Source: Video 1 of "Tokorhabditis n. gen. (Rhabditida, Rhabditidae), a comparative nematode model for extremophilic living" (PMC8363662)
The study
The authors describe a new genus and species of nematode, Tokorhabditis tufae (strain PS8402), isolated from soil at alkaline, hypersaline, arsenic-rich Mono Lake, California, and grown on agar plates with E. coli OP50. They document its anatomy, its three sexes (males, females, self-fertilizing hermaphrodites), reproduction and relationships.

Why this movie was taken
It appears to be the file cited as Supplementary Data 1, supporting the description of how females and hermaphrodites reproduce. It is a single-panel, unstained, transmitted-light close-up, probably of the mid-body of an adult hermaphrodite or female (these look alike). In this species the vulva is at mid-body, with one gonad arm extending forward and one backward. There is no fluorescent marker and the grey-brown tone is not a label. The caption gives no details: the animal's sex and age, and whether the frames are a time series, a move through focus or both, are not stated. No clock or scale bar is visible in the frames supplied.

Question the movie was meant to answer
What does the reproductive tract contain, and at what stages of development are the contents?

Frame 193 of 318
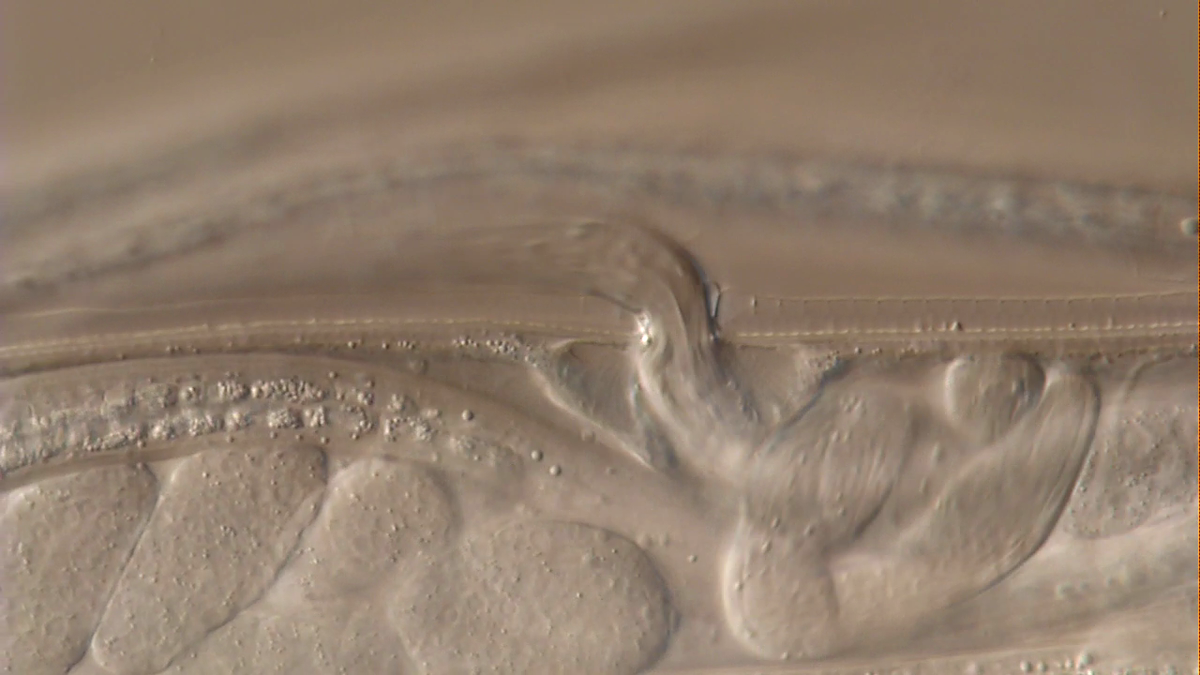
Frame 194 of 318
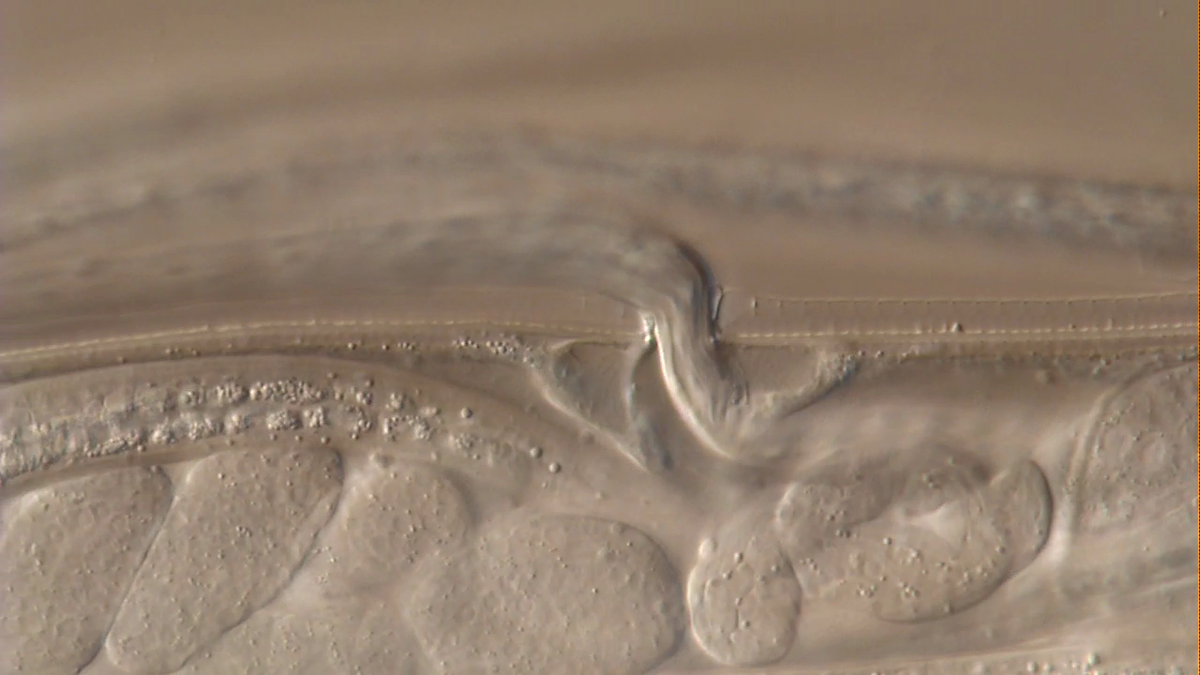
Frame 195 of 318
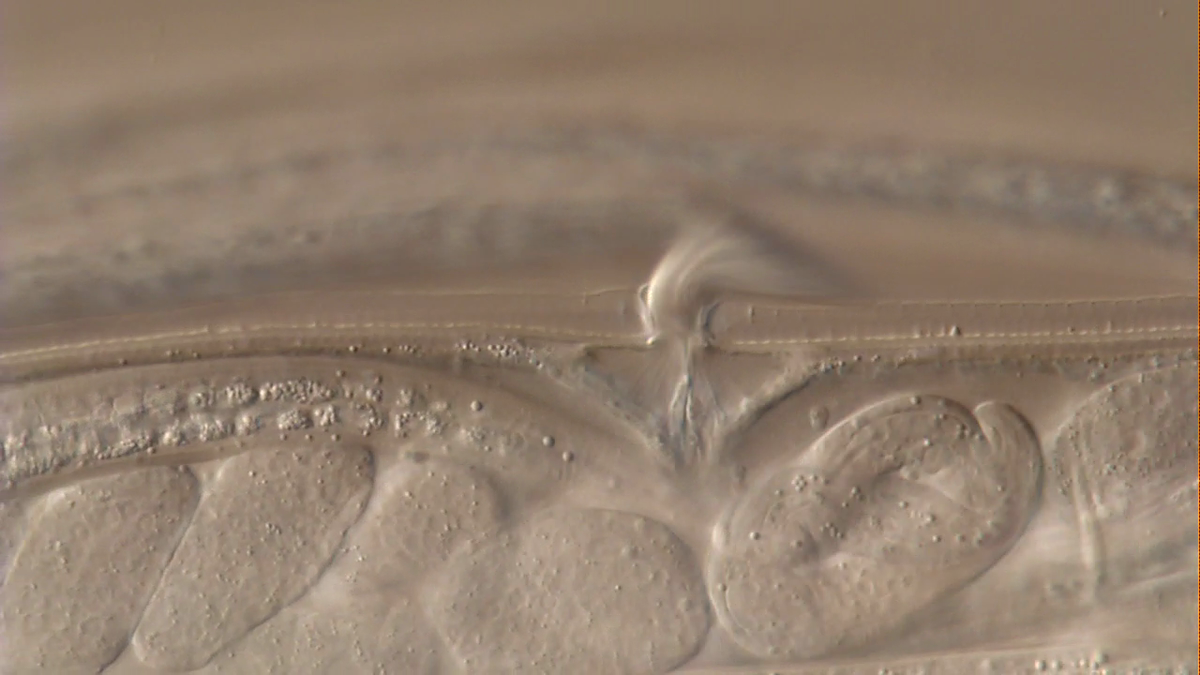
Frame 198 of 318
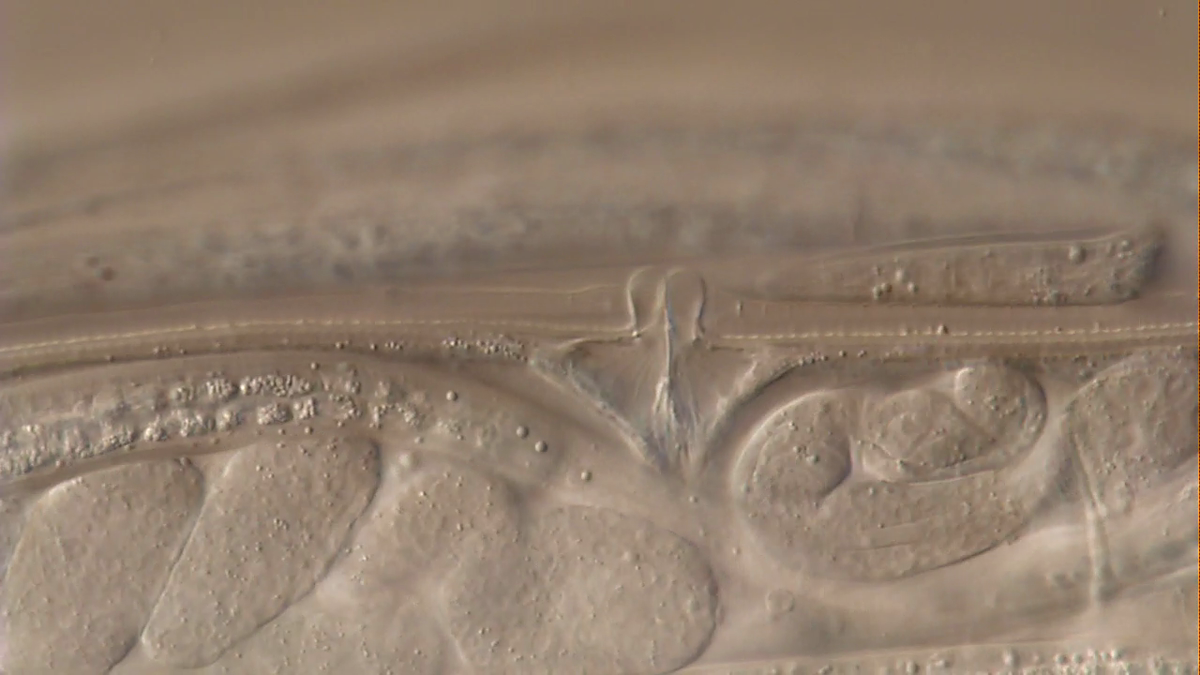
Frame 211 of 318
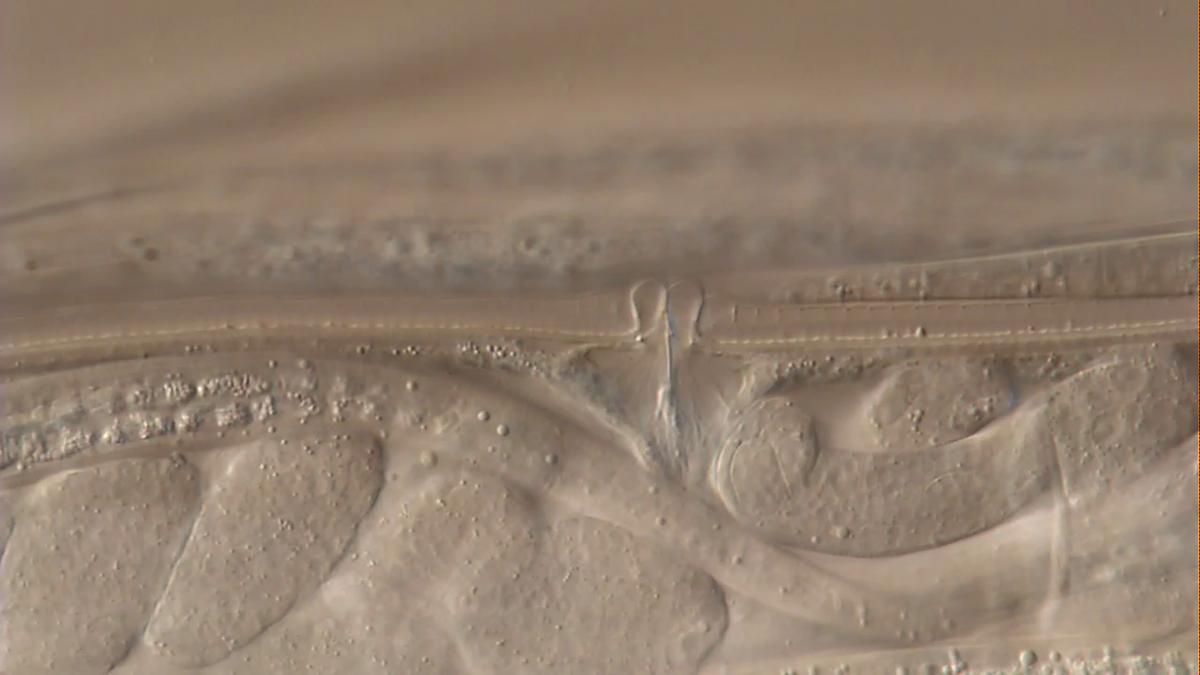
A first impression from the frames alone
A thin strand or membrane edge appears as the juvenile leaves, then fades. Seen: a curved edge shows between the sibling and the nuclei-bearing body at 193. From 194 to about 227 it is a narrow, sharp strand running from between the two bodies across the gut tube. It bends slightly as neighbours move and is faint by 236-245. The notes do not mention it, and I cannot find it before the exit. Inference: it could be a fold of uterine wall recoiling after losing the juvenile, a contracting band of uterine or body-wall muscle, or the edge of a thin envelope or cuticle left behind by the newborn. Published work cited in the notes reports no rigid eggshell in this species, so a residual envelope would be informative about hatching.

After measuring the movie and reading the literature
A tissue band appears briefly after one birth
In the one filmed birth of a live-bearing worm, a thin double-edged band, probably a fold of the mother's own soft tissue, is seen between the young left behind for about 40 movie frames, then starts to spring back and loses contrast within about four frames.

Three tests this finding needs cannot be run: there is 1 birth in 1 animal, no focus series and no marker. What the band is, and whether it follows every birth, is therefore untested.

What is seen is a real structure. As the juvenile leaves, frame 194 shows a double contour cupping the shoulder of the nuclei-bearing embryo and running along the ventral wall; from 195 a band crosses the gut, and the embryo's tip bulges past it and is notched by it. It is about 6-11 pixels wide and can be followed for about 40 frames. Its absence before the exit is weaker: none was seen over the gut, but other edges score as high earlier, and a pale double line already lay between the bodies at about frames 28-76.

The strand does more than bend and fade. From 222 to 234 its gut part moved 32 pixels, beside gut patches moving 20-28, while the embryo did not move. In the two earlier intervals it did not follow the gut to its right, and in frames 200-210 it moved with the embryo, so gut drag is shown only late. At 235 it reversed at 10 of 10 heights, with embryo, sibling and granule sharpness unchanged through 238. Contrast then collapsed at 236. One measure puts the edge 42 pixels further right by 238, but a stricter tracker follows such a move at only 3 of 10 heights and loses the strand at most others. None of 373 control edges moved 30 pixels in four frames. The start of a recoil is secure; its full size is not, and a second faint edge may have been unmasked.

The likeliest identity is a fold of the mother's own tissue, probably uterine wall (about 55%), since the paper describes a thick-walled uterus that expands around young. Another maternal strand, muscle or gut crease is about 30%. An envelope left by the newborn is about 7%: eggs of this species lack the middle and inner shell layers and the permeability barrier. A strand already there and merely brought into view is about 7%.

The source captions the movie only as giving birth. Its text and Figures 1, 2 and 4 show no such band, and Table S1 lists sequences. The nearest other paper, PMC10325857, covers egg coverings in fixed material. What is left as new is one sighting of a transient band, close to what a loose wall would do on emptying. Several births filmed with a labelled uterine sheath would decide.

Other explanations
1. Another maternal structure (uterine or gonad sheath muscle, suspensory tissue, nerve process, or a crease of the gut wall): about 30%. For: the band spans the gut and its lower end bends along the gut's lower edge at 227-234; quick loss of contrast at 236 fits a crease smoothing out. Against: a gut crease does not readily explain the part that notches the embryo, nor the drift with the embryo in frames 200-210; a structure fixed to the body wall should not slide about 30 px. Active contraction is not separable from passive recoil.
2. Envelope or cuticle left by the newborn: about 7%. For: timing. Against: it spans the gut and reverses as if tethered; electron microscopy finds T. tufae eggs without middle and inner shell layers or a permeability barrier, so a 6-11 px double contour would need a folded sheet. No envelope stain exists here.
3. A pre-existing strand brought into view by focus or rearrangement: about 7% as the whole account, higher for the appearance alone. For: scene change at 192-195 and the pale double line at 28-76. Against: the reversal at 235 occurs at constant sharpness.
4. Noise, splice or compression: under 1%; trackable for about 40 frames at several heights.

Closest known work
PMC10325857 (passages opened) is nearest besides the source: same species, electron microscopy of egg coverings and embryo growth; no rigid eggshell. Differs: fixed sections and dissected eggs; the passages read show no birth or recoil.
PMC8363662 (opened; source): same movie; thick-walled, expanding uterus; strand not mentioned.
PMC9400524 (passages opened): T. tauri and T. atripennis; same uterine wording; no strand in what was read.
PMC7341117 (abstract only): C. elegans vulval muscle under egg-extrusion stress; different structure.
Searches found nothing closer. What is left as new: only the sight of this transient band in 1 birth, identity unknown.

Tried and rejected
Ridge score as proof of absence before exit: failed, pre-exit edges reach 18.3. Edge measure at y 560-572 as a pre/post control: failed, pre-exit median 27.4 against 27.1 during. Claim that the strand is dragged by the gut throughout: narrowed to frames 222-234, as two earlier intervals disagree. Claim of a clean 42 px snap: narrowed, as the strict tracker follows it at 3 of 10 heights. Scale from cuticle annules: no consistent period, so sizes stay in pixels. Duplicate frames and refocus at the end: tested, rejected.

